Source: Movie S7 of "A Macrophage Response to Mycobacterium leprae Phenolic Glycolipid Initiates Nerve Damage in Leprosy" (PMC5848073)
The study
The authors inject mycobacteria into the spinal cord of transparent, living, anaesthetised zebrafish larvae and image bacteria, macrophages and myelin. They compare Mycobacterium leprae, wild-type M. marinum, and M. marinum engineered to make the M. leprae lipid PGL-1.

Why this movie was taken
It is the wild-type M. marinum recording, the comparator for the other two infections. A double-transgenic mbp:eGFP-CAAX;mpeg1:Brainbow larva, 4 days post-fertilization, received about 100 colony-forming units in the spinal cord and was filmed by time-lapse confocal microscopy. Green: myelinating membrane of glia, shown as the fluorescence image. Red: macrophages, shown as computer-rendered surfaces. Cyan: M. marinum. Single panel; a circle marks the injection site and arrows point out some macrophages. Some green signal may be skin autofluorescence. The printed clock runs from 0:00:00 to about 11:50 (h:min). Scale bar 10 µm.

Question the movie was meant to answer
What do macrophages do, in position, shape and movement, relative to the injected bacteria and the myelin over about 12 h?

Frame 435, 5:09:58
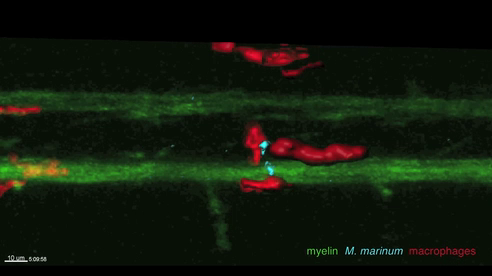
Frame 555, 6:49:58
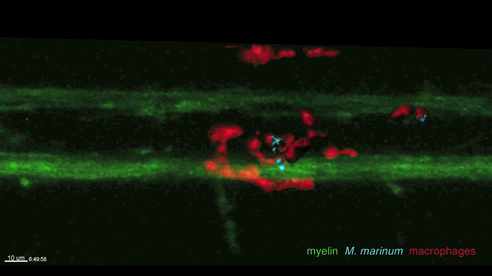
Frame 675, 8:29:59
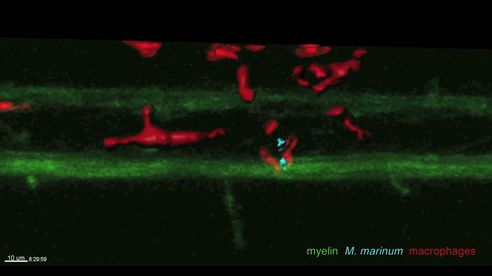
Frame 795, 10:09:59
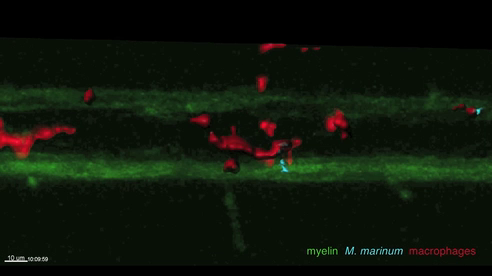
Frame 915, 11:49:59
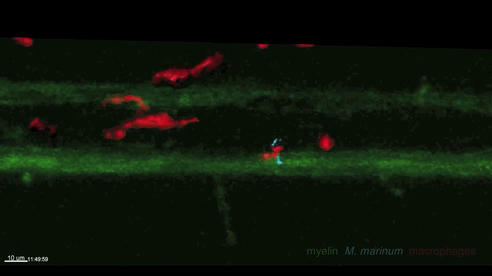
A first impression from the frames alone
Injected clumps sit in a macrophage-free pocket, ringed but not filled by macrophage signal. Seen: from about 6:50 macrophage pieces form a ring or C shape around the clumps with an unlabelled gap, clearest at 6:50-7:05. Visitors cover the clumps and leave without them. Inference: the bacteria may lie inside an unlabelled host cell, a dead phagocyte or a spacious vacuole, so visitors meet an occupied compartment rather than free bacteria. That would explain why repeated coverage fails to clear them. Surface thresholding could also leave thin macrophage cytoplasm unrendered.

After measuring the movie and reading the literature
Bacterial clump beside remnants of a macrophage outline
A clump of bacteria that seems to sit in an empty pocket was drawn in hollows of a macrophage from the first hour, and the pocket is most simply what remains of that drawn outline, although whether the host cell died cannot be told from this movie.

What cannot be tested comes first: this movie holds drawn surfaces from one fish and one clump site. It has no death marker and no optical slices, so neither host death nor whether the bacteria are inside the cell can be shown.

The first reader saw a clump ringed but not filled by macrophage. Pieces do form a C or broken ring near frame 575, but the lasting, empty pocket does not hold up. At the start the clump sits in hollows of one macrophage body, with red in 92% of directions, against 1-7% for shifted positions and 3-4% for free bacteria in the same frames. The surround is about 58% in the ring period and 33% at the end; only 1 of 31 well-surrounded measurements is later than frame 383. Red lies within 0.9 um of bacteria in 76-100% of time points in every period. The gap exceeds the early gap by about 0.8 um, in rendered data.

One part holds. After frame 380, 6 of 9 contact episodes hid more than half of the visible clump, and in 6 of 6 it reappeared at 80% or more of its earlier area. Visible bacteria still decline overall, so partial removal is possible, and overlap in projection is not proof of contact.

The simplest account is that the clump was taken up at the outset and the host's drawn surface opened at about frames 149-159, leaving pieces. That is inference. I first described continuous fading, but a later test went against it: after frame 380 the unvisited resident piece shows no progressive shrinkage (rho -0.12, p 0.36), and the larger early size rests on few unvisited time points. Bleaching is real: myelin halves. The M. leprae host cell also shrinks as its movie dims, and is in two or three pieces in 23 of 97 samples. Pieces dwindle after PBS as well. I therefore put host death at about 25%, below thinning or bleaching. Nothing supports an unlabelled cell type or a giant vacuole.

The nearest known case is in the source paper. Fig. S4 shows bacteria with residual macrophage fragments, called dead, for the PGL-1 strain at two days; the movie legend says heavily infected macrophages stay at the site for most of imaging. Figures 3 and 5 do not measure clump surround. Clumps outliving their hosts are known in culture; rapid corpse uptake is known in zebrafish. What is left is a small count at one site, so interest is low.

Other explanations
Pure rendering hole (about 30%): separate Imaris surfaces, or label excluded from phagosomes, leave any bacterium in a hollow. For: the same hollows early and round mobile infected cells. Against: it does not by itself explain the fall in surround from 0.92 to 0.33.
Unlabelled host cell (about 4%): nothing shown supports it and no reporter tests it; the paper's TEM found all observed bacteria in macrophage phagosomes, though the TEM shown in Fig. 5 is M. leprae at 6 dpi.
Spacious vacuole (about 4%): gap excess only about 0.8 um; such phagosomes exist in cultured cells and M. leprae TEM shows clear space round bacilli.
Free extracellular clump (about 2%): not separable from a dead host here.

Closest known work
Nearest: PMC5848073 (opened; source), Fig. S4B,C: bacterial cluster with macrophage fragments. Differs: PGL-1 strain and 2 days, against wild type and 12 h here. Left as new: only the count that the clump reappears after 6 of 6 hiding visits, at one site.
PMC5319838 (opened, passages): cultured human macrophages die after taking up M. tuberculosis clumps, the bacteria stay with the corpse and new macrophages internalise it. Here death and uptake are unproven.
PMC12893048 (opened, passages): dying M. marinum-infected zebrafish macrophages lose membrane signal; 8 of 8 apoptotic cells were efferocytosed, median 15 min. If the host here died, it was not cleared that fast, which counts mildly against simple apoptotic death.
PMC5432432 (opened, passages): tight versus spacious phagosomes in culture.
PMC4509513 (opened, keyword passages; mainly the abstract): unengulfed apoptotic macrophages necrose in granulomas.

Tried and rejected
Frame duplication or splice: none apart from title holds. Hole-filling containment was unreliable because dark shading breaks the red mask; replaced by radial coverage with two controls. Fixed box on the M. leprae cell lost it by drift; tracking corrected this. Progressive shrinkage of the resident after frame 380: tested and not found, so my earlier wording of continuous fading is withdrawn. Visitors carrying the clump off whole: rejected in 6 of 6 hiding visits; partial removal not excluded. Bacterial growth: visible cyan falls rather than rises, but bleaching and occlusion make this uninformative. Cyan body at 777-779: lies left of the clump before the visitor reaches it, not evidence of removal.

